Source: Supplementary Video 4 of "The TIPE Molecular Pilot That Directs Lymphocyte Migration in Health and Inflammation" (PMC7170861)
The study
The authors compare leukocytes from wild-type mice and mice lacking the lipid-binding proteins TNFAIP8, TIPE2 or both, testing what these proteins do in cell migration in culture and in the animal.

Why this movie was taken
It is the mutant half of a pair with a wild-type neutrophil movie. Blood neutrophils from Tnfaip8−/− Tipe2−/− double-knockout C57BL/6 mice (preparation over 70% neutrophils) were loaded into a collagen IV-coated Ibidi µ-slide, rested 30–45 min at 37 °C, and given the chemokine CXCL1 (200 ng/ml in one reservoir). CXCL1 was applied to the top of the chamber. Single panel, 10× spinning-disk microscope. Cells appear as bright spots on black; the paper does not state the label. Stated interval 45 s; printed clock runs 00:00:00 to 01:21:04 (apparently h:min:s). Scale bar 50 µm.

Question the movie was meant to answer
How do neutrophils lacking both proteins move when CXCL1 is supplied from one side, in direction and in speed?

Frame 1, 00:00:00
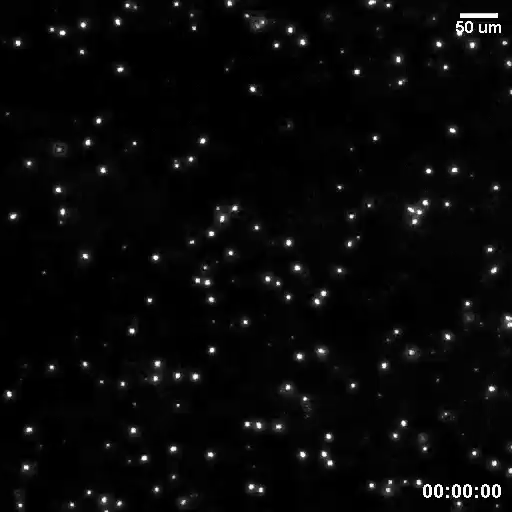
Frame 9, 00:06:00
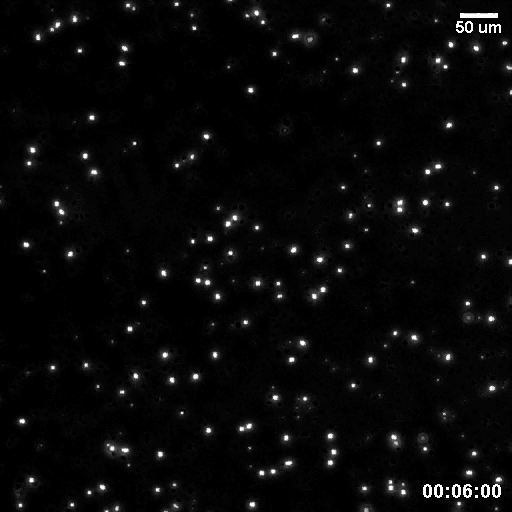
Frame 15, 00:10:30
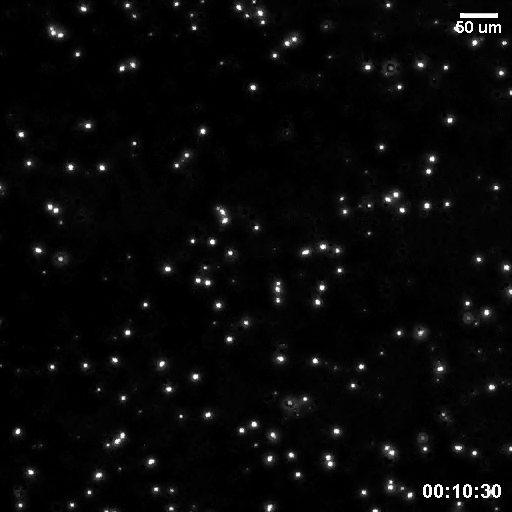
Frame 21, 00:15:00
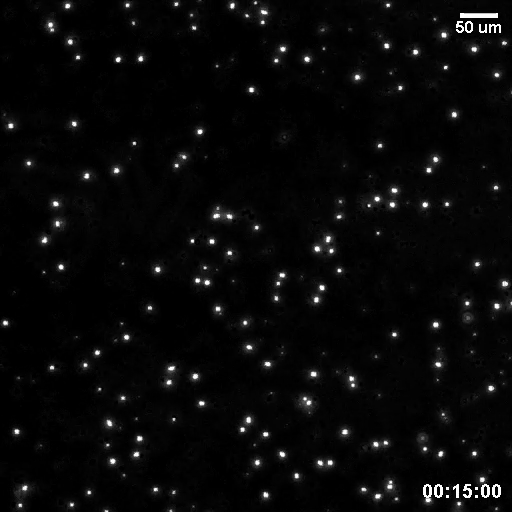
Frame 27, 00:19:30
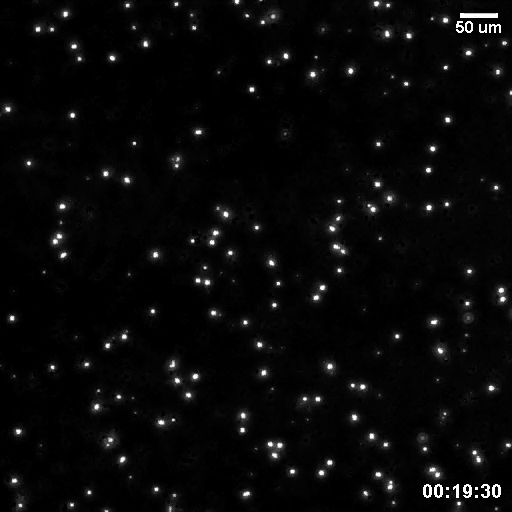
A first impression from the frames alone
A slow-creeping class hidden between 'mobile' and 'immobile': one cell creeps about 40 µm in 34 min, then parks beside a fixed cell for the last 47 min. Seen: in every contact-sheet frame one cell starting just below the static central pair moves only a few µm between samples. It covers roughly 40 µm net, away from the source and sideways, by about frame 46 (about 1.2 µm/min). It then stops about 20 µm from a fixed cell and stays there to frame 108. A small spot right of centre creeps similarly slowly and ends beside another small fixed spot, staying close from about frames 34-36 on. A third wobbles within roughly 30 µm near a fixed central spot throughout. They end up displaced in different directions and fixed neighbours do not move, so stage drift does not explain it. The notes use only fast crawlers (about 4.4 µm/min) and fixed cells. Inference: these could be monocytes or lymphocytes in the >70% neutrophil preparation, ageing neutrophils, or neutrophils with high adhesion and slow rear release. The first keeps a net course for about half an hour, whereas the notes find fast crawlers lose their heading in 4-5 min. The three end no nearer the source, but three cells prove nothing. Distances are estimated by eye from the scale bar.

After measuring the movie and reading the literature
Most 'slow creepers' look like loose, jiggling bodies
Tracking confirms a group of slow-moving spots in the mutant neutrophil movie, but 31 of 43 move at random as loose particles jiggled by heat would, while a minority, including the one cell singled out, hold a course for a while, and similar move-then-stop cells occur in the normal movie.

The reader saw something real, but the tests that would prove its nature, staining and focus, cannot be run on this movie. Tracking all 108 frames shows cells stuck to the floor, fast crawlers and a slow group between. The stage does not drift. The named cell was followed without a gap: 40 µm net in 34 min, then parked about 20 µm from a fixed cell to the end.

What the slow group is doing is mostly different from what was proposed. Crawling cells tend to keep their course: fast crawlers here have a step autocorrelation of 0.45 and an exponent of 1.48. The slow group as a whole has 0.04 and 0.99, as diffusion gives. Taken without selection, 31 of 43 bright slow tracks cannot be told from random steps; 9 are persistent and 3 the opposite. Their diffusion, about 1.8-1.9 µm²/min, is a third of the thermal value for a free 6-7 µm sphere, reasonable for one resting on a wall, and dim spots diffuse twice as fast. Most drift down and left while stuck cells do not. I infer loose bodies in a preparation only >70% neutrophils. Against this, step size varies by 16-21%, diffusion does not track brightness among bright spots, and the downward drift fades late. Two of the reader's three examples behave like this group.

The headline cell is an exception. Its creep was persistent (0.43, above 20,000 of 20,000 random simulations) and ran against the sideways drift. Afterwards its steps were as large but caged within about 2 µm, as a tether would give. Slow crawling followed by tethering is likeliest, but one hand-picked cell cannot exclude a push or local flow.

Neither behaviour is special to the mutant. The wild-type movie has slow random tracks (5 of its 9 slow tracks) and two creep-then-stop tracks of 78, against one of 114 plus the named cell in the mutant; the search missed the named cell, so these are lower bounds. Loose bodies are scarcer in wild type (14 of 360 windows against 110 of 512), but one movie each cannot separate genotype from preparation.

The paper does not mention the slow group. Its loose bodies move at 1.9-3.2 µm/min along their paths, below nearly all cells in Supplementary Fig. 1f, so they probably did not shape its conclusions. Using passive bodies to measure drift is already published (PMC4334969). I score this as an ordinary passive contaminant with a few unexplained slow crawlers.

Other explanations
1. A distinct, actively slow-crawling leukocyte class (monocytes, lymphocytes, ageing or sticky neutrophils): about 15% for the 31; possible for some of the 9 persistent tracks. Needs Ly6G/Ly6C/CD3/B220 staining, which cannot be run. Against: no step memory and a diffusion rate of thermal size. Active cells with memory shorter than 45 s could mimic this.
2. A continuous mixture of fast crawlers that pause and loose bodies, with no third class: about 10%. The two-humped speed histogram argues against it, but several persistent slow tracks are such mixtures.
3. Named cell: active crawling 55%, local flow or push 25%, chance diffusion 20%. It was hand-picked; the next highest autocorrelations in frames 1-46 among 38 slow tracks were 0.35 and 0.28. A nearby dim particle did not travel with it.
4. Identity swap: not seen for the named cell. Some other class members (94, 124, 130, 141, 210) have gappy or mixed tracks.
5. Stage drift or localisation noise: excluded by immobile cells.
6. Attraction to the fixed neighbour: unsupported; it parks about 19 µm away, and no neighbour test across cells was made.

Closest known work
Nearest: PMC4334969 (opened). T cells in lymph node; passive particles moving by drift plus Brownian-like motion are used to remove drift, and a Brownian-like cell population is separated from others. Same: passive bodies reveal drift, step statistics separate classes. Differs: tissue, T cells, two-photon. Left as new: only the count in this particular movie.
PMC9154114 (opened): murine neutrophils towards CXCL1 have slowly decaying velocity autocorrelation, unlike Brownian motion. Same: persistence marks crawling. Differs: no passive subset in the passages read.
PMC3118187 (opened): µ-slide chamber; likens control migration to Brownian motion, which shows that random steps alone do not prove passivity; no floating class in the passages read.
PMC13056362 (abstract only): classifies Brownian, confined and directed tracks.

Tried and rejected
First tracking included clock text and gave false slow tracks in the WT movie; masked and redone. The first linker found the named cell in only 88 frames; replaced by a dedicated follower. My idea that the named cell is purely Brownian was rejected for frames 1-46. Near-identical step size as evidence was weakened: 9.5% in a chosen subset became 21% unselected. The automatic creep-then-park search missed the known example because of track gaps, so its counts are lower bounds and its rates are not reliable. Gusting flow as the main cause of the jiggle rejected: variance of the ensemble mean step is 0.13 and 0.18 against 0.13 and 0.14 expected. The idea that loose bodies contaminate the paper's directionality result was rejected. Tracking check: mean up-cosine of fast cells 0.12 DKO, 0.81 WT, the same contrast as the paper's.

